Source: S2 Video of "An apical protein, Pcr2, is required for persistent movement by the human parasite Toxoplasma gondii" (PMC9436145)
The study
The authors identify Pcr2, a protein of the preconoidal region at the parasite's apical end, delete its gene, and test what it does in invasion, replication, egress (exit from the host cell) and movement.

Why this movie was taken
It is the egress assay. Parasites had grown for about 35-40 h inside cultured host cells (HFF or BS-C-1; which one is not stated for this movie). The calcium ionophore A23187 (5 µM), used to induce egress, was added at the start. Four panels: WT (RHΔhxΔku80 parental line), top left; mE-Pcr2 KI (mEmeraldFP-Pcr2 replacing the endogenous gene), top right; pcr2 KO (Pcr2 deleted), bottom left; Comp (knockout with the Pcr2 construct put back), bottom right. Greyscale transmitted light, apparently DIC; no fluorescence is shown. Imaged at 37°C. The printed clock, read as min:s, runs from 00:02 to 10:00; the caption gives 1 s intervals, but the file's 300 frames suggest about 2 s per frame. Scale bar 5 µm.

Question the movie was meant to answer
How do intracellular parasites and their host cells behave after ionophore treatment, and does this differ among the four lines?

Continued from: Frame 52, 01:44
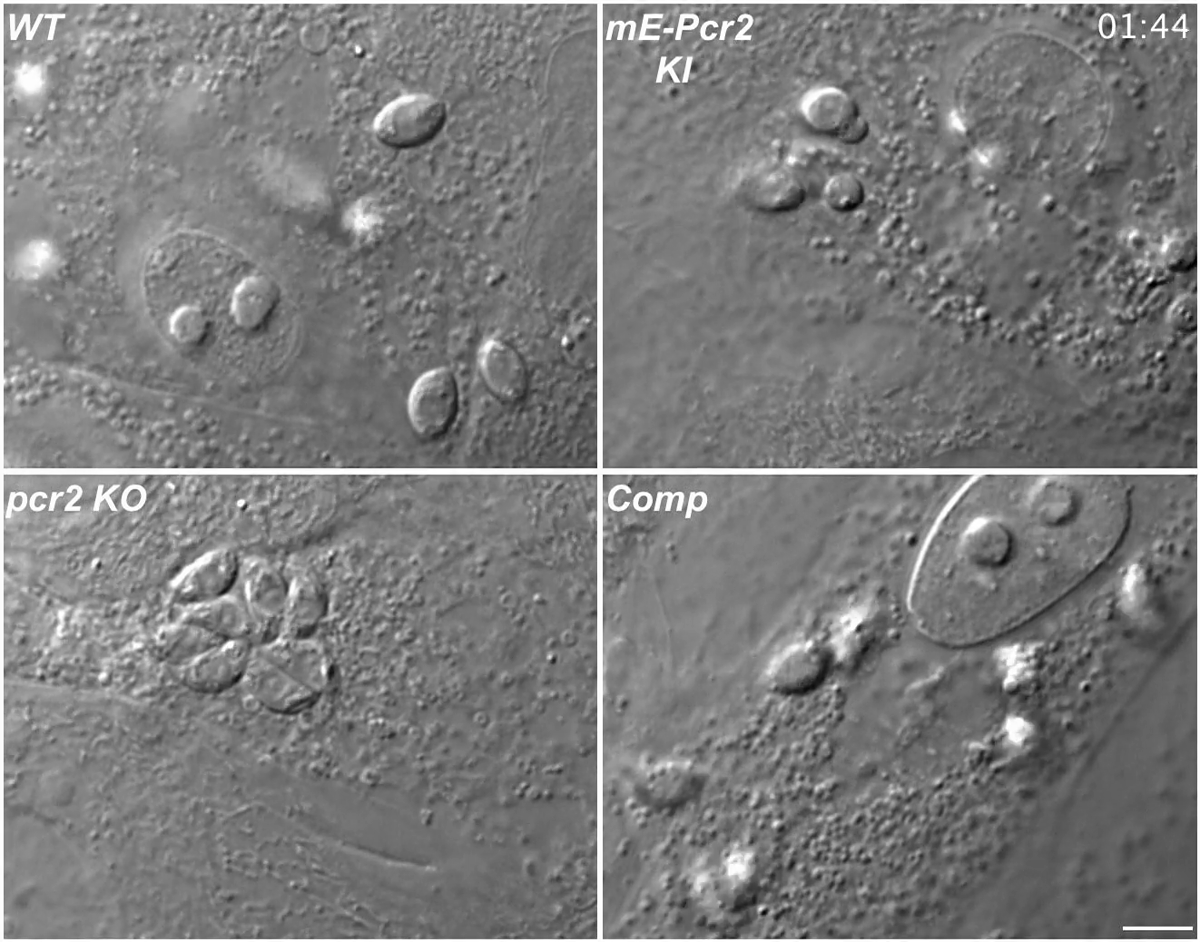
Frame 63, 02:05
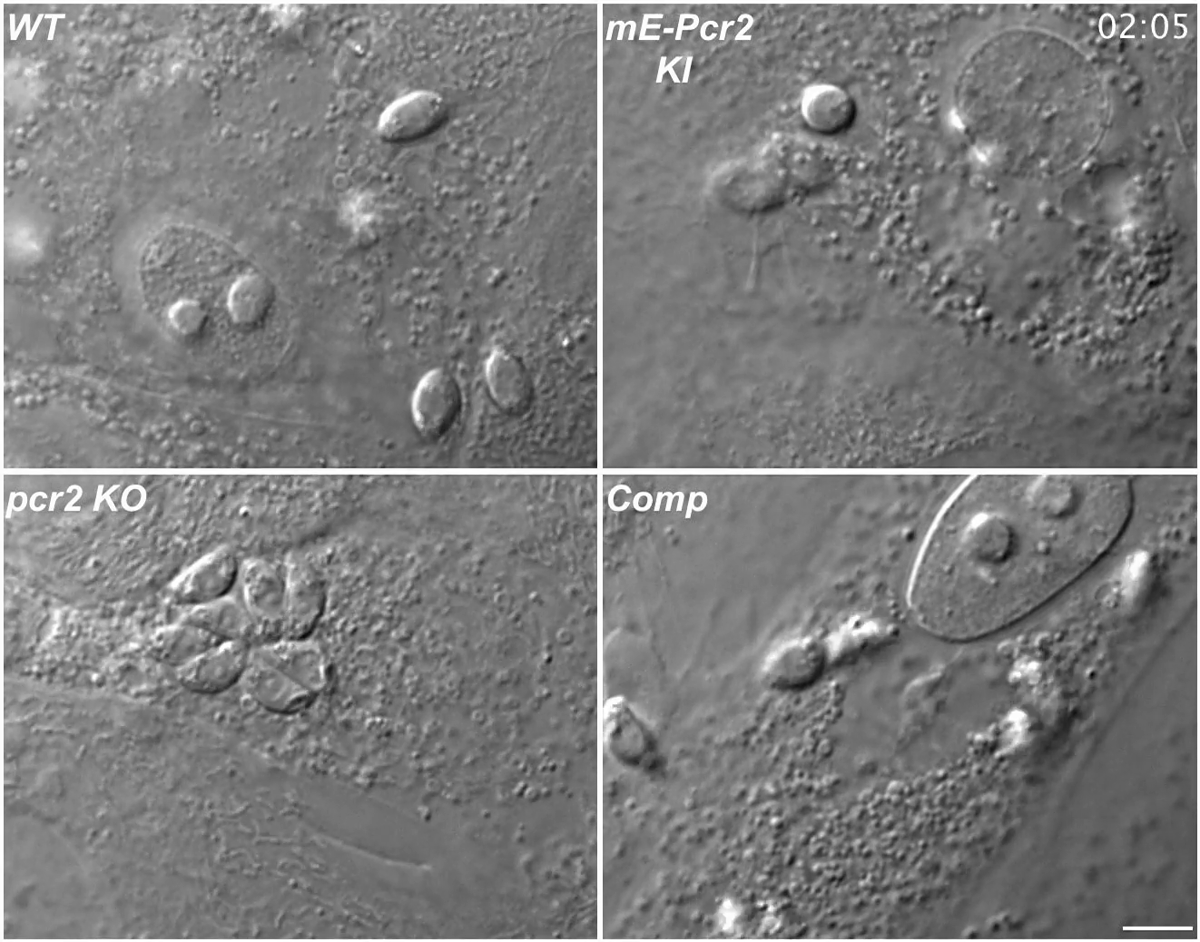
The parasites carrying Pcr2 are still pushing through barriers, and one in Comp probably leaves its host cell here. The parasite at the outer margin of the granules becomes two-lobed by 01:52. Its leading lobe then grows as the trailing one shrinks, until by 02:05 a clear oval with a small tail lies farther out. That is what a tachyzoite looks like when it squeezes through a tight opening, perhaps the host plasma membrane, under motor force. The knock-in parasites finish the same passage: the upper one takes in its last small lobe by about 01:54, and the third pulls a thin neck and a shrinking knob after it until nothing remains among the granules by about 02:00. One rounded cell and two overlapping blurred ones are left at the edge of the host.

In WT, an out-of-focus parasite travels about 12 µm in 20 s along a curved path, pausing near 01:52 as it looks compact, then lengthening and moving on. The knockout sisters shift only slightly and remain clustered, showing no such constriction or travel.

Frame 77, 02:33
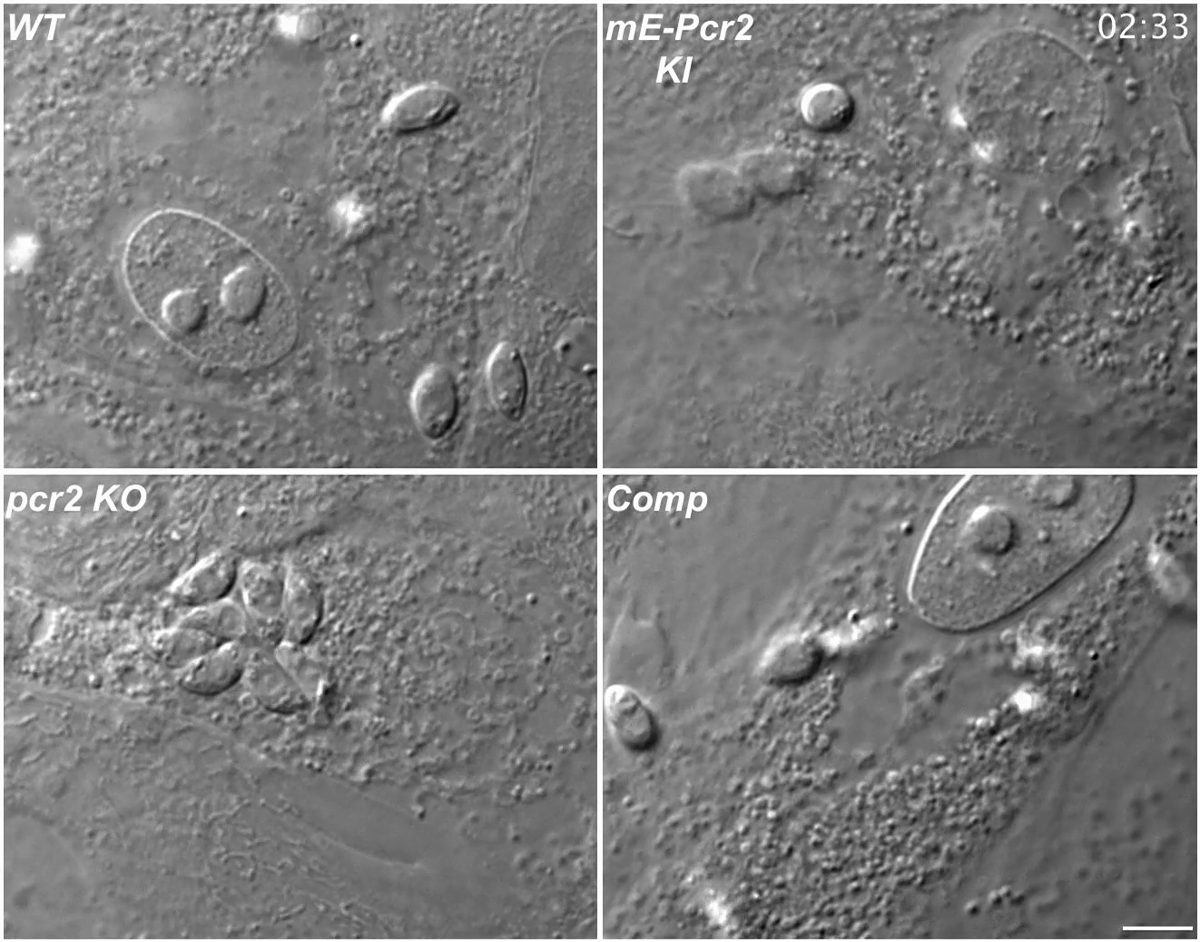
The Pcr2-carrying parasites now mostly use their motors without travelling far. In Comp, the parasite beside the nucleus keeps one end nearly fixed while its body swings: it is long at 02:11, compact at 02:19, a spindle at 02:24, compact at 02:30, then oblique again. Repeated tipping at this pace supports active pivoting, probably with one end attached. The Comp parasite that probably left its host has lost its tail, as expected once a squeeze is finished. In the knock-in, the two blurred cells that came through the constriction advance about 2 µm beyond the granules.

The knockout shows its first distinct late change: by 02:30 one member of the lower pair tilts and narrows toward the vacuole's edge, while its sisters stay put. This may be residual motility, but it is not yet escape.

The WT nucleus regains a full, sharp outline on refocusing but is about a quarter narrower than at the start and still grainy, so the host nucleus has truly condensed.

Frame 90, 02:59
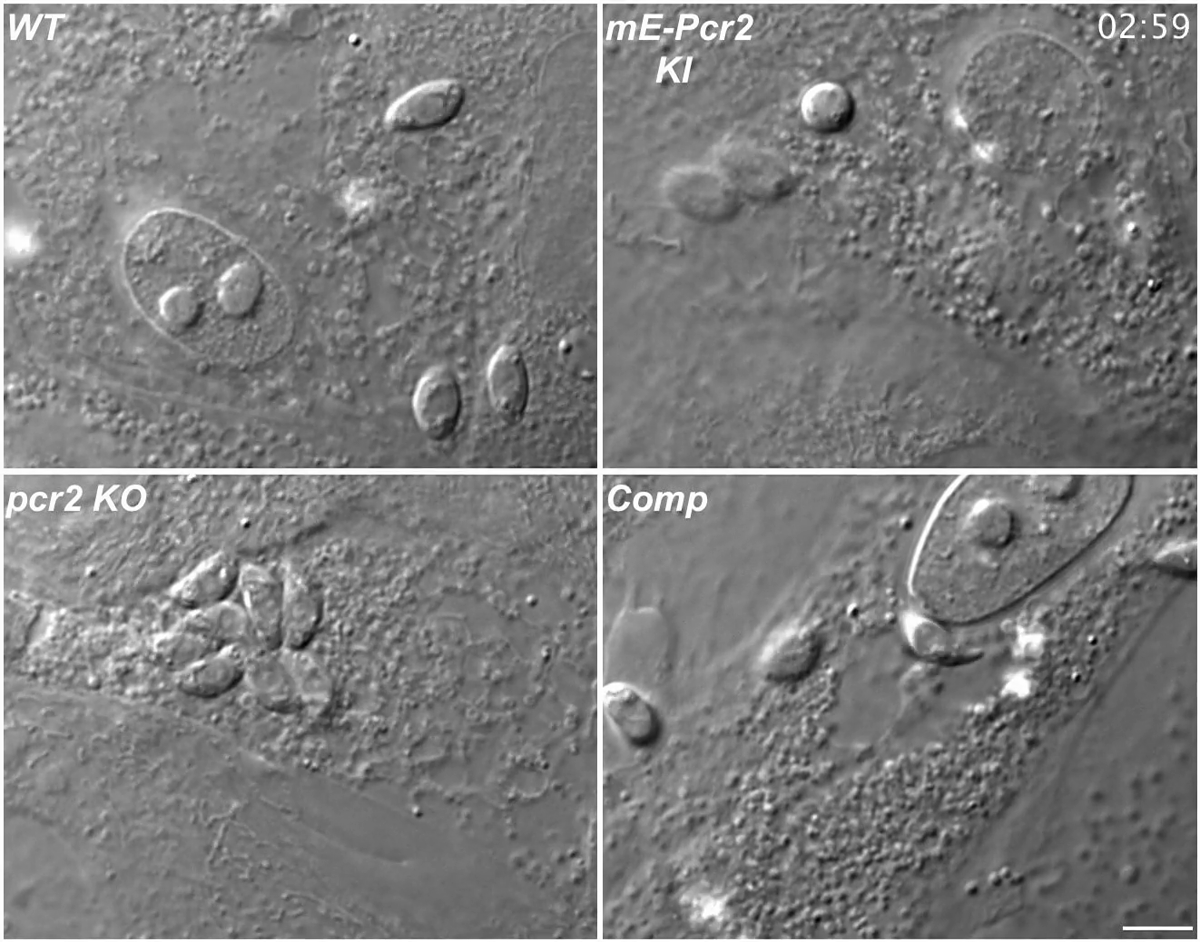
A second Comp parasite now breaks into travel, so a long stay in one place is not motor exhaustion. This cell had been rocking on the opposite side of the nuclear tip from the pivoting one. It lengthens toward the tip by 02:41, draws back by 02:46, then advances from 02:51; at 02:59 it emerges in focus as a curved crescent, tapering into the organelle-poor space left by the vacuole. It gains roughly 3 µm in the last 4 s, near the earlier gliding speed. One explanation is that adhesion at one end anchors a working motor until contact lets it push forward. The pivoting parasite meanwhile shifts along the host margin almost out of view, and a pointed profile reappears there by 02:51, probably the same cell turning.

The knockout parasite that tilted toward the vacuole's edge stands out briefly as a narrow blade pressing into the granules by 02:38, then broadens again and ends beside its sister: posture changes, but no escape follows. WT and knock-in parasites barely travel, so brief stillness alone does not distinguish the mutant. The knock-in's blurred pair now shows two separate ovals.

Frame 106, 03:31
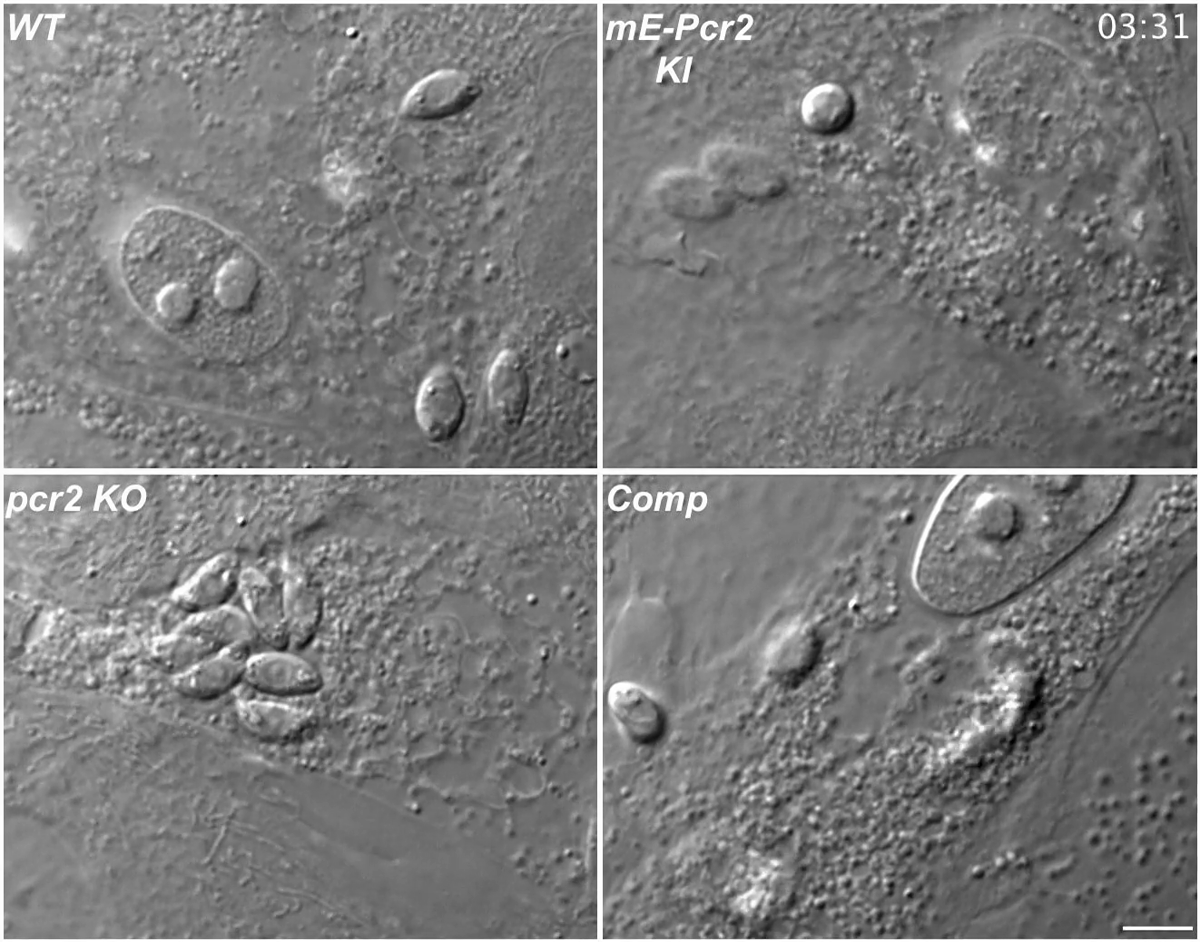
The knockout parasites now show their clearest movement so far, yet it still fails to carry them away. Between about 03:05 and 03:17 the lower pair, the same cells that tilted earlier, swing from steeply oblique to nearly parallel and crosswise, and one ends up 2-3 µm nearer the host cytoplasm's edge. Their sisters stay packed in place, apart from one in the upper group that narrows and seems to extend outward. Coordinated turning over seconds, with neighbours still, is better explained by residual motor activity than by host drift. Loss of Pcr2 therefore probably impairs sustained, directed propulsion rather than abolishing movement, though a persisting vacuole could also confine them.

In Comp, the crescent-shaped parasite slips across the nuclear tip by 03:09, turns toward the old vacuole space by 03:17, then blurs beneath or above the granules, while a bright, displaced rim spreads along the vacuole margin, probably from more than one parasite. The nuclear outline reappears intact. Another Comp parasite leaves view beside the nucleus. WT and knock-in parasites shift only slightly.

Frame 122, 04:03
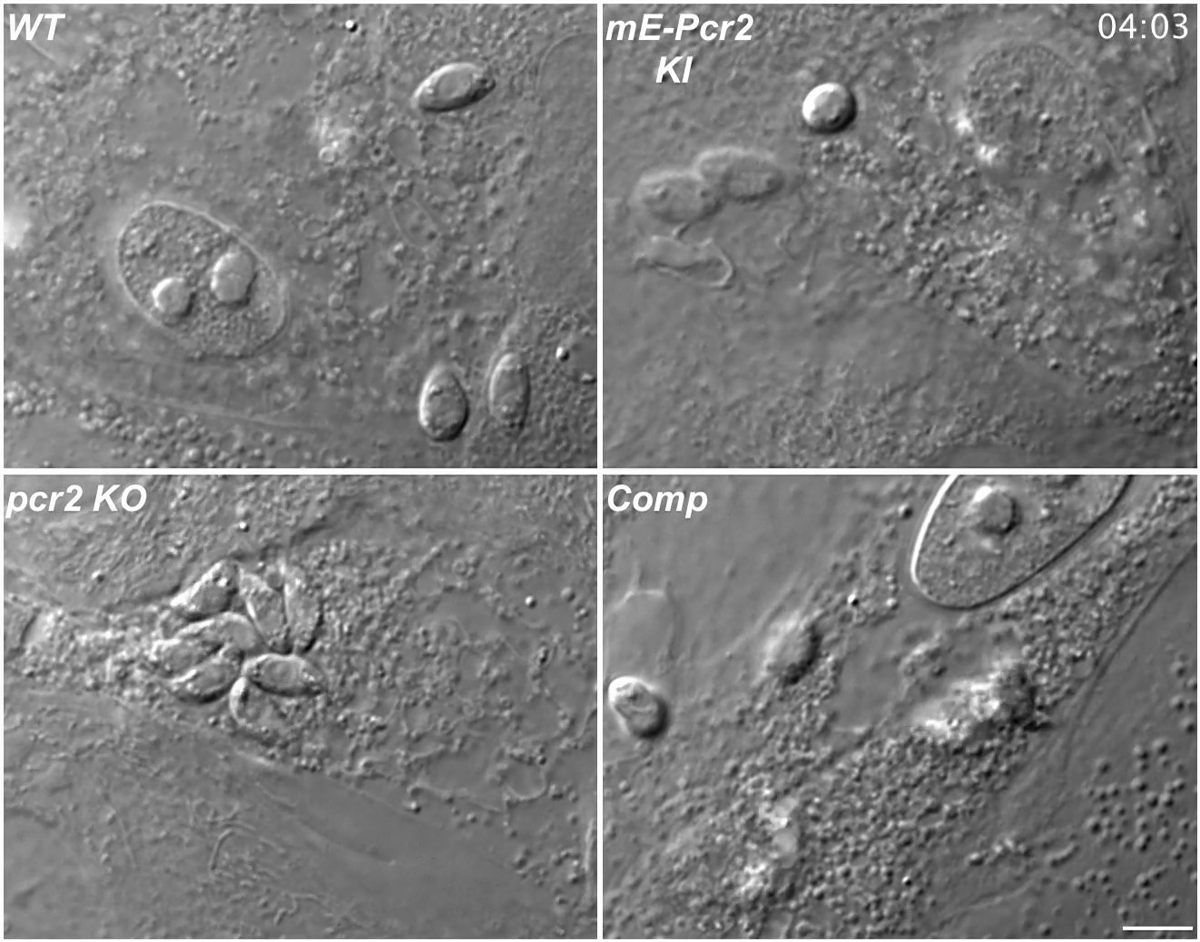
The knockout parasites again turn without leaving. Between about 03:38 and 03:42 the lowest one, which had swung crosswise, pivots back to a steep angle, its inner end now converging on the point where its sisters also meet, so the group looks like a rosette again. A swing within seconds among nearly still neighbours suggests working motors. The shared pivot suggests that basal ends remain tethered at the residual body or that the vacuole still confines them. This supports a failure to turn motor activity into sustained travel.

In Comp, the hidden parasites keep rocking: the displaced granules at the vacuole margin first extend toward the nucleus, then by 04:03 lie along the lower edge. A second disturbed patch, deeper in the granules, shifts a few micrometres after 03:53. The out-of-focus WT body near the old vacuole also moves about 3 µm, mostly late.

The knock-in ovals barely travel, but a pale, sharply edged loop emerges beside them, possibly host membrane deformed during exit, though refocusing contributes.

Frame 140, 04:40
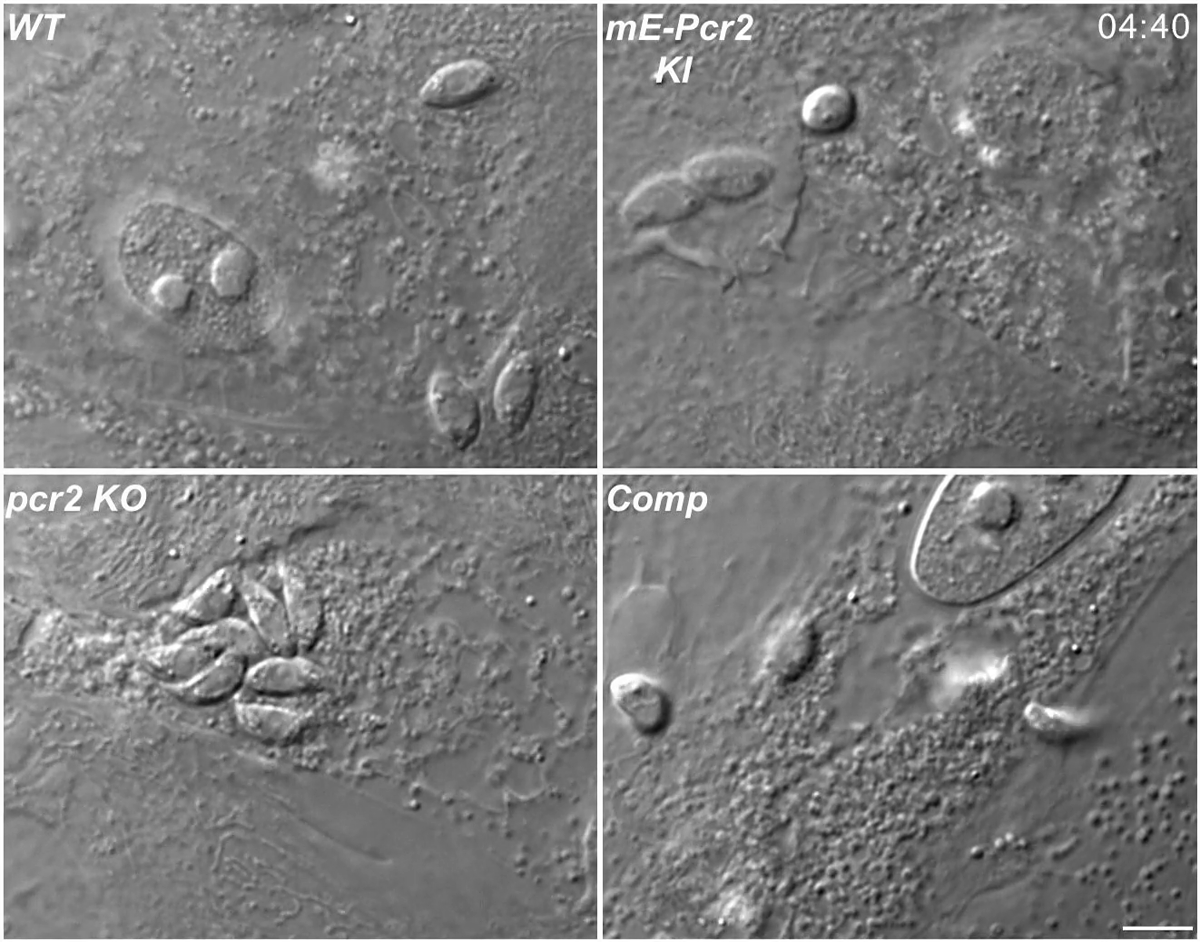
A Comp parasite breaks out of the granular cytoplasm, confirming that the displaced patch at the vacuole margin hid at least one actively moving cell. Between 04:03 and 04:09 it travels at least 4 µm and appears as a crescent in the organelle-poor host margin. It then bends only slightly until about 04:27, tips almost upright by 04:34, and by 04:40 has swung its outer end sideways while its inner end barely shifts. This again fits one-end attachment with an active motor, but whether it has crossed the host membrane is unclear. Much of the patch remains and changes shape, so probably another parasite is beneath or above it; the deeper patch moves a few micrometres farther from the vacuole.

The knockout's lowest parasite swings back crosswise by about 04:09-04:15, then stays there. Its swing reverses the previous pivot, so its motility appears real but nonproductive.

The WT pair tilts slightly, and the knock-in ovals shift about 1 µm. The membrane-like loop beside them changes, with refocusing contributing.

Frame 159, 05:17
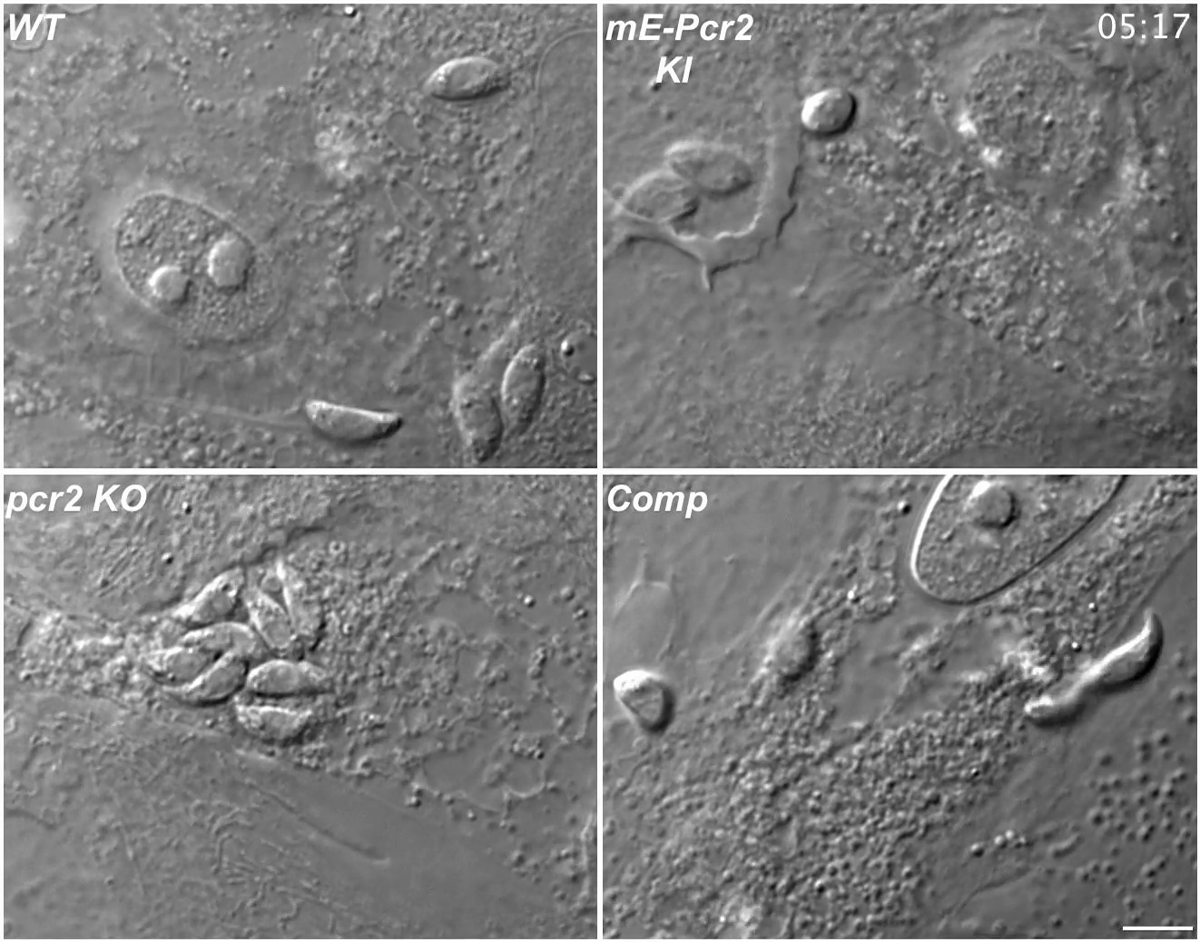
Stalled parasites carrying Pcr2 are travelling again, more than four minutes after ionophore, so their motility is episodic rather than a single burst. In WT, a previously hidden parasite appears as a blur by the nucleus at 04:46, travels roughly 6 µm and rises into focus by 04:59. It then lies flat as a sharp crescent by 05:12, perhaps on the host surface.

In Comp, the crescent at the host margin swings its outer end repeatedly about a nearly fixed inner end until 05:06. The disturbed patch meanwhile leaves the vacuole space toward it and shrinks as a second body appears beyond by 05:17. The joined profile is about 12 µm long, too long for one tachyzoite, so a hidden sister probably broke out beside the first. Part of the deeper patch also runs about 5 µm in 6 s, near gliding speed, before fading from view.

The knockout sisters hold their positions and orientations, with only slight shifts in the upper group. The knock-in ovals barely move; the sharper membrane-like loop around them may be retracting host membrane, though refocusing contributes.

